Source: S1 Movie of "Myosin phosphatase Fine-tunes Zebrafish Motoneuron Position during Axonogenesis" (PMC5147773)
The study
The authors use live imaging of zebrafish embryos to ask how spinal motoneurons, whose cell bodies lie in the spinal cord while their axons run through adjacent tissues, develop alongside those tissues, and what genes are involved.

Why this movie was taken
It is part of the basic description of normal development, in living, anaesthetised embryos mounted in agarose at 28°C; no mutation or drug treatment is stated. A caudal primary (CaP) motoneuron, a ventrally projecting spinal motoneuron, is labelled red (mnx1:mKate). Evx1:Gal4; UAS:GFP labels spinal interneurons green, and occasionally also individual notochord cells and muscle fibres, so single cells of different tissues can be followed together. Single panel, both channels overlaid. Filming starts at 21 hours post fertilization; the printed clock runs from 0 to 640 min (the caption says 620 min) over 33 frames, about 20 min apart. No scale bar or orientation label is seen in the frames supplied.

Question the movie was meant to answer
How do the positions of labelled cells in the spinal cord and adjacent tissues compare with that of the CaP motoneuron over time?

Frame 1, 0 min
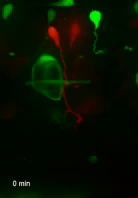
The trunk of this embryo is a stack of tissues that must lengthen together while one neuron bridges them. The CaP motoneuron keeps its cell body in the ventral spinal cord and sends its axon out of the cord, past the notochord, to innervate ventral muscle of its segment. If cord, notochord and muscle extend or slide at different rates, soma and axon could be carried apart; single labelled cells in each tissue let us measure that.

At 21 hpf, CaP has already left the cord: its mKate-filled axon runs ventrally past the notochord cell and muscle fibre, with short side processes at fibre level and a forked, enlarged tip that is probably a growth cone still exploring. The soma is teardrop-shaped, tapering into the axon. A fainter mKate-positive neuron nearby is probably another motoneuron.

The GFP-labelled notochord cell has its cytoplasm pressed into a thin rim and dorsal cap, as expected of an inflating vacuolated cell. One thin fibre, probably slow muscle by its shape, crosses the CaP axon's path. An Evx1 interneuron has extended its axon ventrally and turned it lengthwise within the cord. These starting positions are the reference for any later displacement.

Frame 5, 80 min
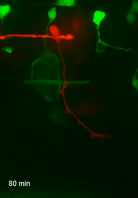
CaP is still lengthening its axon: the tip advances steadily through ventral tissue, repeatedly forking, and by 80 min stretches more lengthwise than ventrally. This supports the growth-cone reading. The side process at fibre level withdraws, probably as short-lived exploration of muscle is pruned.

The cord is wiring at the same time. The Evx1 interneuron just dorsal to CaP sends an axon past the motoneuron soma to the ventral cord, ending in a small fork. A strong mKate-positive axon with a swollen leading tip runs lengthwise past CaP's soma, probably from an mnx1-expressing interneuron. A separate GFP-labelled axon grows lengthwise toward the other Evx1 interneuron and reaches its axon by 80 min, so the branch-like process there is probably this newcomer and not a new branch.

The notochord cell's dorsal cap thins and its GFP fades, consistent with vacuole expansion, though bleaching could contribute and its outline barely changes. CaP's soma, the notochord cell and the fibre remain nearly aligned, so tissue sliding is not yet evident.

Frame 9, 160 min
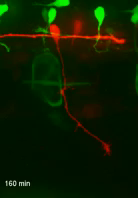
The ventral cord is wiring by axons that pass one another. The strong mKate-positive axon continues lengthwise beyond the second Evx1 interneuron, while a GFP-labelled growth cone travels the opposite way, crosses that interneuron's axon, meets the mKate axon and follows the same path past CaP's soma. They may be using each other, or shared tract cues, as a substrate. The second interneuron's own axon appears to loop back dorsally in a U, as a commissural axon crossing beneath the midline might. However, a faint Evx1 soma is appearing at the top of the rising limb, so that limb could instead be this neuron's axon; depth is not visible here.

CaP's growth cone loses its lengthwise prong and turns ventrally, bearing many short processes. The axon still lengthens at close to its earlier pace, gaining about two-thirds of a notochord cell length, so the growth cone is probably sampling muscle while it advances. Side processes reappear near the fibre.

The notochord cell's ventral edge extends, supporting growth along the dorsoventral axis. CaP's soma, fibre and notochord cell still hold their lengthwise alignment.

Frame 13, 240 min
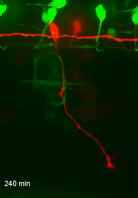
CaP keeps growing ventrally at nearly its earlier pace: the axon gains a little over half a notochord cell length, and its growth cone stays mostly compact, so it is probably following a path more than sampling broadly. Side processes near the fibre now persist, with one reaching across the notochord cell, so this site may be a maintained choice point or early branch.

Behind it, the cord adds longitudinal axons. The strong mKate-positive axon has left the field. One GFP-labelled growth cone continues along the cord and leaves too, while another follows the mKate axon's direction, passing the second Evx1 interneuron. A third axon emerges more ventrally and passes CaP's axon. The faint Evx1 soma near the second interneuron brightens steadily, probably accumulating reporter, and a thin process now descends from it along the line of the U's former rising limb. That limb may therefore have been this neuron's axon, so commissural growth by the second interneuron remains a guess.

The notochord cell's dorsal cap fades, and by 240 min its remaining walls lie slightly farther along the trunk, the ventral one now crossing CaP's axon. A second GFP-labelled profile at notochord level, probably another notochord cell, leaves the field in the same direction by 220 min. Soma and fibre barely move; this is at most a first hint of relative sliding.

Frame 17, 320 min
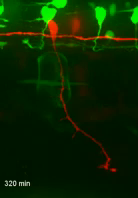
The notochord is now sliding past both cord and muscle, so the hint at 240 min becomes measurable. The notochord cell's two end walls move the same way along the trunk at nearly constant spacing, and one clears CaP's axon by 320 min. This is displacement, not expansion of one cell; it probably reflects cumulative lengthening of the vacuolating notochord. CaP's soma and the muscle fibre instead drift slightly together the opposite way, and the axon shows no sign of being dragged by the notochord.

CaP's growth cone nearly stalls, adding only about a tenth of a notochord cell length, and splits into short, blunt prongs, probably sampling ventral muscle. The side processes at fibre level shrink away while two small ones show farther ventrally, weakening my maintained-branch reading.

Beside CaP, an Evx1 interneuron brightens until its soma visually merges with its neighbour's. An axon descending from this pair turns lengthwise in the ventral cord, then climbs dorsally behind an enlarged growth cone. This U-shaped course fits the commissural route known for Evx1-expressing V0v neurons (PMC4759709), although a midline crossing cannot be seen here.

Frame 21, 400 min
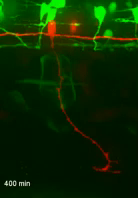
The notochord keeps sliding while CaP stays with cord and muscle. Both end walls of the labelled notochord cell move on in the same direction at similar spacing; the trailing wall closes on CaP's axon and the leading wall leaves it. The axon's notochord-level stretch instead drifts slightly the other way, with soma and fibre, so it is probably anchored to muscle or its surrounding matrix and mechanically uncoupled from the notochord.

CaP's tip makes almost no ventral progress. Its stubs become two thin prongs pointing opposite ways lengthwise, with a side process just above, while the two mid-axon processes withdraw. This is probably the start of terminal branching on muscle, though the prongs could still be exploratory.

In the cord, the climbing Evx1 growth cone crosses the mKate-positive axon and leaves the field, trailing its axon. Another growth cone passes CaP's axon ventrally, slowing beyond it, and at least two more pass in succession near CaP's soma, consistent with later axons following earlier ones.

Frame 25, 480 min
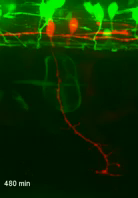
The notochord keeps sliding beneath an axon that does not follow it. Both labelled end walls advance again at similar spacing, the trailing one nearer CaP's axon, while soma, axon and muscle fibre drift slightly the other way. The cell also seems to deepen: its ventral edge descends gradually while its dorsal edge holds, as an inflating vacuolated cell would. Other structures sharpen abruptly at 440 min, so a change in imaged depth may add to its fuller outline.

CaP's tip gains little ground and keeps its two lengthwise prongs, supporting terminal branching. By 480 min several fine side processes sprout along the ventral axon, up to just below the notochord cell, probably as CaP begins to sample muscle along its path; they are too new to call stable branches.

In the cord, another mKate-positive axon with a thick leading end advances steadily past the second Evx1 interneuron, alongside the earlier axon and in the same direction. A GFP-labelled growth cone precedes it, and others trail, consistent with followers using an established tract. The mixed signal at an Evx1 soma is this axon crossing it, not evidence of co-expression.

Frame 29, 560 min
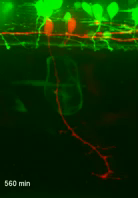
The ventral trunk is deepening, and CaP's distal axon is being carried with it. The tip sits farther ventral, but an established side-process base is displaced almost as much, so most of the gain is probably passive stretch, not growth-cone advance. The notochord cell's ventral edge also descends while its dorsal edge barely moves. One side process lengthens by 520 min and persists, as does a shorter, more proximal one just below the notochord cell pointing the other way, favouring collateral branches; the process nearest the tip withdraws.

The notochord's sliding continues: both labelled walls advance again at similar spacing, while CaP's soma and notochord-level axon drift the other way and the muscle fibre hardly moves.

In the cord, a GFP-labelled swelling at the ventral margin gains a dorsally climbing process by 540 min, whose upper end turns lengthwise by 560. This supports a commissural axon emerging from beneath the midline, though descent from a nearby soma is possible. The Evx1 soma beside the second motoneuron brightens, probably as reporter accumulates, and another faint soma appears near the second interneuron.

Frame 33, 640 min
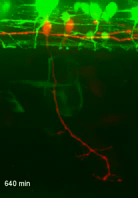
The notochord's displacement relative to CaP continues, but now mostly because CaP moves: CaP's soma and notochord-level axon drift with the cord, while the labelled notochord cell's end walls shift little. The trailing wall meets the axon dorsally as the cell's outline fades, so its final position is less certain. Across the movie, CaP has stayed roughly aligned with cord and muscle while the notochord slid past, consistent with mechanical uncoupling.

CaP's tip again descends alongside its collateral base, supporting passive stretch as the trunk deepens. A second process there lengthens opposite the persistent one, making a pair of probable muscle collaterals. The more proximal process below the notochord cell also persists, so collaterals are probably forming at two levels of the ventral axon. The terminal prongs persist.

In the cord, a GFP-labelled axon grows rapidly past the second motoneuron and CaP. The Evx1 soma beside the second motoneuron appears to send an axon to the ventral margin. The faint soma near the second interneuron brightens, probably accumulating reporter; a growth cone leads away from it after 600 min, though its origin is uncertain.

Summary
CaP keeps its soma in the ventral cord while its axon crosses the notochord's flank to reach muscle, so tissues that move differently could shear it. Its growth cone advanced at a nearly even pace until about 260 min, then stalled and split; opposed terminal prongs formed between 280 and 340 min and lasted. Side processes appeared along the ventral axon by 480 min, and probable collaterals persisted at two levels by 640 min. This order, growth-cone bifurcation and then distal collaterals, is the one described for wild-type CaP (PMC3549987). Late tip descent matched that of the collateral base, so it was probably mostly passive stretch.

The labelled notochord cell held its lengthwise position until about 160 min. It began shifting by about 240 min and then slid past CaP with little change in length, while its ventral edge descended and the cell deepened by roughly a third, with imaged depth perhaps contributing. Elsewhere, expansion of vacuolated notochord cells pushes their neighbours tailward past somites and neural tube (PMC8327291), which fits the sliding here, although that force is not visible. CaP, much of the nearby cord and the muscle fibre drifted modestly the opposite way. Meanwhile mnx1- and Evx1-labelled axons built longitudinal tracts, and more Evx1 somata became visible, probably by accumulating reporter.

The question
CaP's soma stays close to its own axon and roughly aligned with cord and muscle, while the notochord moves past. At 0 and 160 min the leading end wall of the notochord cell lies beside the axon. By 320 min it has passed, at 480 min the axon overlies the cell, and by 640 min the trailing wall nearly reaches the axon. Relative displacement is about nine-tenths of a notochord cell length. The fibre keeps crossing the axon; both drift the same way, and more than the soma. The movie answers clearly for notochord versus CaP, but only partly for muscle and cord: few cells are labelled, the notochord cell fades, and scale is unmarked. Head–tail direction is unmarked too; the published tailward shift (PMC8327291) only suggests it.

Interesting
1. The soma's lengthwise offset from its notochord-level axon roughly halves (0 versus 640 min), while the soma's distance from the second Evx1 interneuron grows, mostly before 320 min. CaP may adjust its position within the cord, or the cord may stretch unevenly. Confidence is low to moderate. Test by tracking many cord cells and perturbing actomyosin in single motoneurons, or cutting the axon.

2. The notochord cell travels without lengthening much, and only after about 160 min, while growing deeper. A second GFP-labelled profile at notochord level, probably another notochord cell, leaves the field the same way by 220 min, before the labelled cell clearly moves. Elongation accumulated elsewhere could push the labelled cell, with slippage at the sheath or surrounding matrix sparing the axon. I am confident of the movement, less so of the cause. Anterior notochord ablation reverses such displacement (PMC8327291); the test here is to repeat it, tracking CaP's soma and axon alongside several notochord cells.

3. Tip and collateral base descend together late on (480 to 640 min), suggesting a shift from growth-cone advance to towed growth after muscle contact. Confidence is moderate. Test by photomarking axon segments alongside labelled muscle, and severing distal attachments.

